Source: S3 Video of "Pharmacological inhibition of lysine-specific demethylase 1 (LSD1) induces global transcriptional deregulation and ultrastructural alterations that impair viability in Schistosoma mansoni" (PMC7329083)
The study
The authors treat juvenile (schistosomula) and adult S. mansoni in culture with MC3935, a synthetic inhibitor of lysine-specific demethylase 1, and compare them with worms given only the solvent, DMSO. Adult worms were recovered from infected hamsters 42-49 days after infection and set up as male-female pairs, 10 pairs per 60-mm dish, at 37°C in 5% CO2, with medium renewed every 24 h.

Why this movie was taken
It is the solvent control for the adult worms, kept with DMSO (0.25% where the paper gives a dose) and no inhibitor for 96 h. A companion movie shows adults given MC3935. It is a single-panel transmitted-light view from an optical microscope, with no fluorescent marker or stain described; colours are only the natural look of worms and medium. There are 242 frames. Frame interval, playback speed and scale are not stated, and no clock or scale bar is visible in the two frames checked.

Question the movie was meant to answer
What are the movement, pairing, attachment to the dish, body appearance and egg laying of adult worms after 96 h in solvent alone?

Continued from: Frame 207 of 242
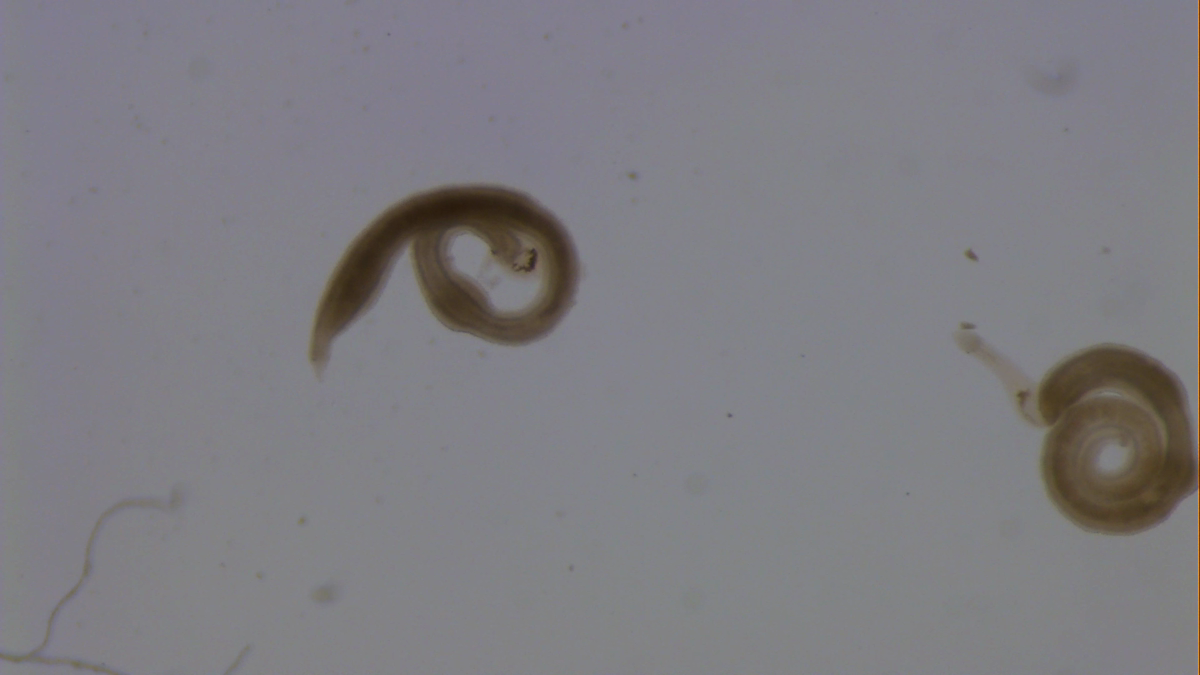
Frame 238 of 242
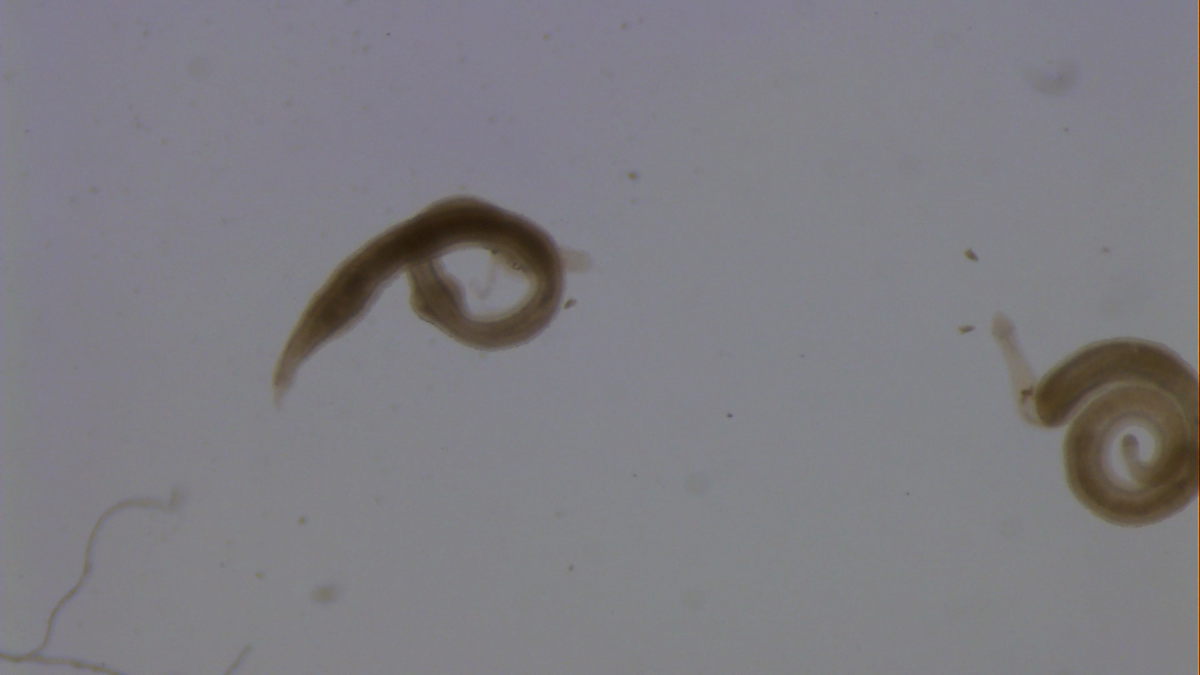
The male reverses direction without uncoiling. His hindbody first sweeps across the front loop, exposing a paler hump of front body on its outer side, then holds, and later swings back over it. The loop ends slightly smaller, so inner longitudinal muscle has probably shortened again rather than relaxing further. The bulge on the near limb persists, perhaps a sustained local contraction or canal fold.

The forebody tip and loose egg-like oval reappear beyond the loop as his edge withdraws. The gut granules become partly covered but hardly shift, again consistent with a sucker anchor. Beside them a slender pale stalk, rooted at the front body's edge, lengthens into view and stays put as the loop moves, pointing roughly at right angles to the forebody as the earlier process did. It is about as long as that process's pale tip, so it is probably the female's front end with less of it exposed, though without the inner line this is less certain. The hook at its end is the separate fleck lying beside it.

The second worm shortens and swings its forebody off its egg-like oval, which stays behind, so any oral-sucker contact was brief. Its coil opens around a narrow, blunt inner end, probably its tail. Both worms remain motile without obvious surface damage, and no new egg-like ovals appear.

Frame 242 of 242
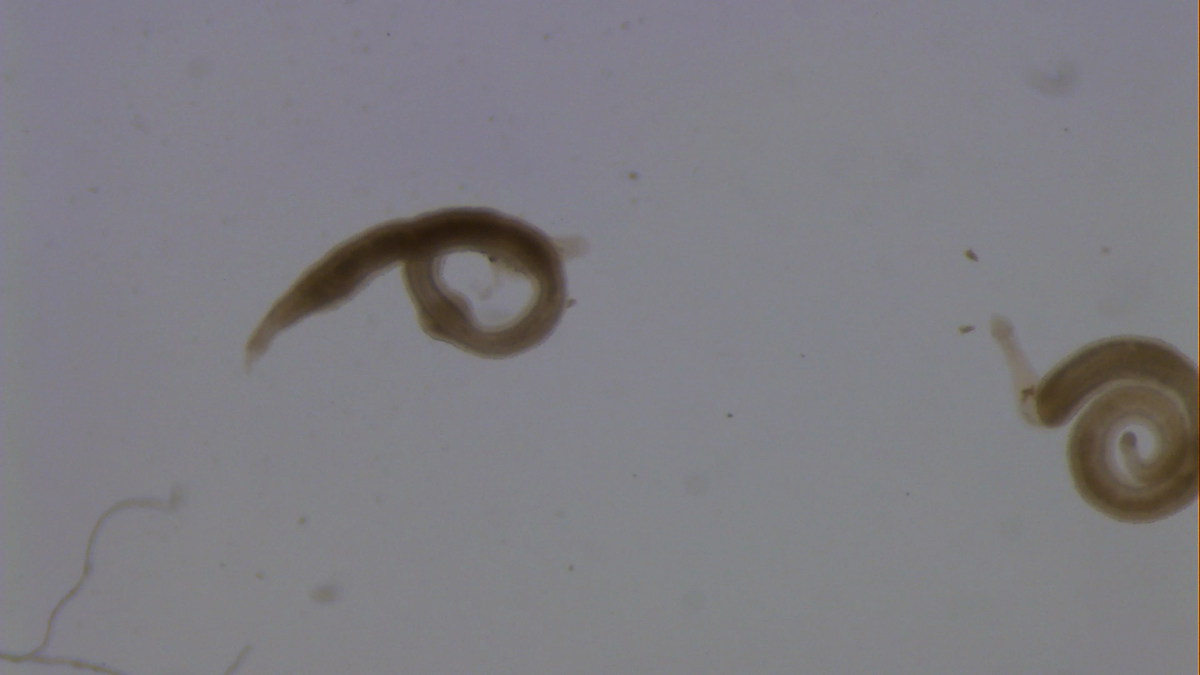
The male is still moving as the movie ends: his hindbody straightens and swings its tail steadily outward, while the hump over his front body flattens. Longitudinal muscle on the inside of that bend is probably relaxing as the opposite side shortens. The loop shifts slightly the other way, and more of its near limb shows beyond the hindbody. The bulge moves along with that limb, so a canal fold or sustained contraction carried by the body remains likelier than a brief twitch.

His gut granules hardly move while the forebody tilts, again fitting a sucker anchor. The short pale stalk stays rooted beside them, probably the female's front end. The loop's edge reaches the loose egg-like oval without clearly displacing it. The second worm is nearly still, apart from a slight coil shift.

After 96 h in solvent, both worms show coordinated motility and no obvious surface damage. Attachment is inferred, pairing of the central worm is probable from the front end seen earlier, and no egg release was seen, though this short view cannot measure laying.

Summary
Adult schistosomes move with circular and longitudinal body-wall muscle acting on a soft, fluid-filled body, under nervous control. The central worm, probably a male, unrolled his spiral from the tail forward (frames 1–52), then widened and redistributed his front loop (64–76). He retightened it, with a sudden jerk at 87 and a sustained curl after it (91–128). He wound further, uncurled by 158–167 behind a closed front ring, folded back (186) and relaxed into one broad loop (207). He was still bending at 242. Front and rear often acted separately, and bends and tail shape changes were reversible. His gut granules, probably hemozoin, stayed within about half a body width throughout while his hindbody swept around them, as if he pivoted on an anchor near the ventral sucker. The second worm repeatedly extended and shortened its forebody. Its coil crept forward into view between about 110 and 190, opened from about 170, and backed off a little after that; the net advance was about half the coil's width. Frame interval is unknown, so I cannot give speeds.

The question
This movie answers partly. Movement is clear: both worms are actively motile (64, 87, 91, 167, 242). Body appearance is fairly clear: outlines remain continuous, without obvious blebbing or collapse, though fine tegument damage would not be resolved. Attachment is only inferred, from the nearly fixed forebody base; no sucker grip is resolved. Pairing of the central worm is probable: a slender process emerging beside his forebody base (1–113) has the pale tip, cross-mark and dark gut line of a female's front end, but her body inside the canal is not distinguishable. No female is seen with the second worm. Egg laying is not answered: the same three egg-like ovals are present at the start and end, two are nudged by worms, and no release is seen. Without counts, other dishes or treated worms, this movie alone cannot show an inhibitor effect.

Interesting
First, the slender process and the male's forebody turn together about the fixed base, keeping roughly 90–125 degrees between them while each swings through most of a right angle or more (26–107). This could mean that the female's front end is held in the canal and the pair pivots on one anchor; her own bending or drag by the overlying body could add to it. Later only a short pale stalk shows (207–242), perhaps the same front end partly drawn in. Confidence is moderately high that it is a female at 1–113, moderate for the stalk. Higher magnification, or gently separating the worms, would decide.

Second, the second worm's forebody repeatedly extends and recoils, briefly touching an egg-like oval at 207, while its coil makes a net advance. This could be sensory probing or creeping with a slipping oral sucker. I am sure of the motion, not its purpose. Timed side-view imaging on surfaces of different adhesiveness would help.

Third, a local bulge on the male's loop persists from 207 to 242 and moves with the body. It could be a sustained contraction, canal fold or enclosed female. Confidence is low. Muscle-relaxing treatment would test contraction; confocal imaging after phalloidin staining could separate the other two.

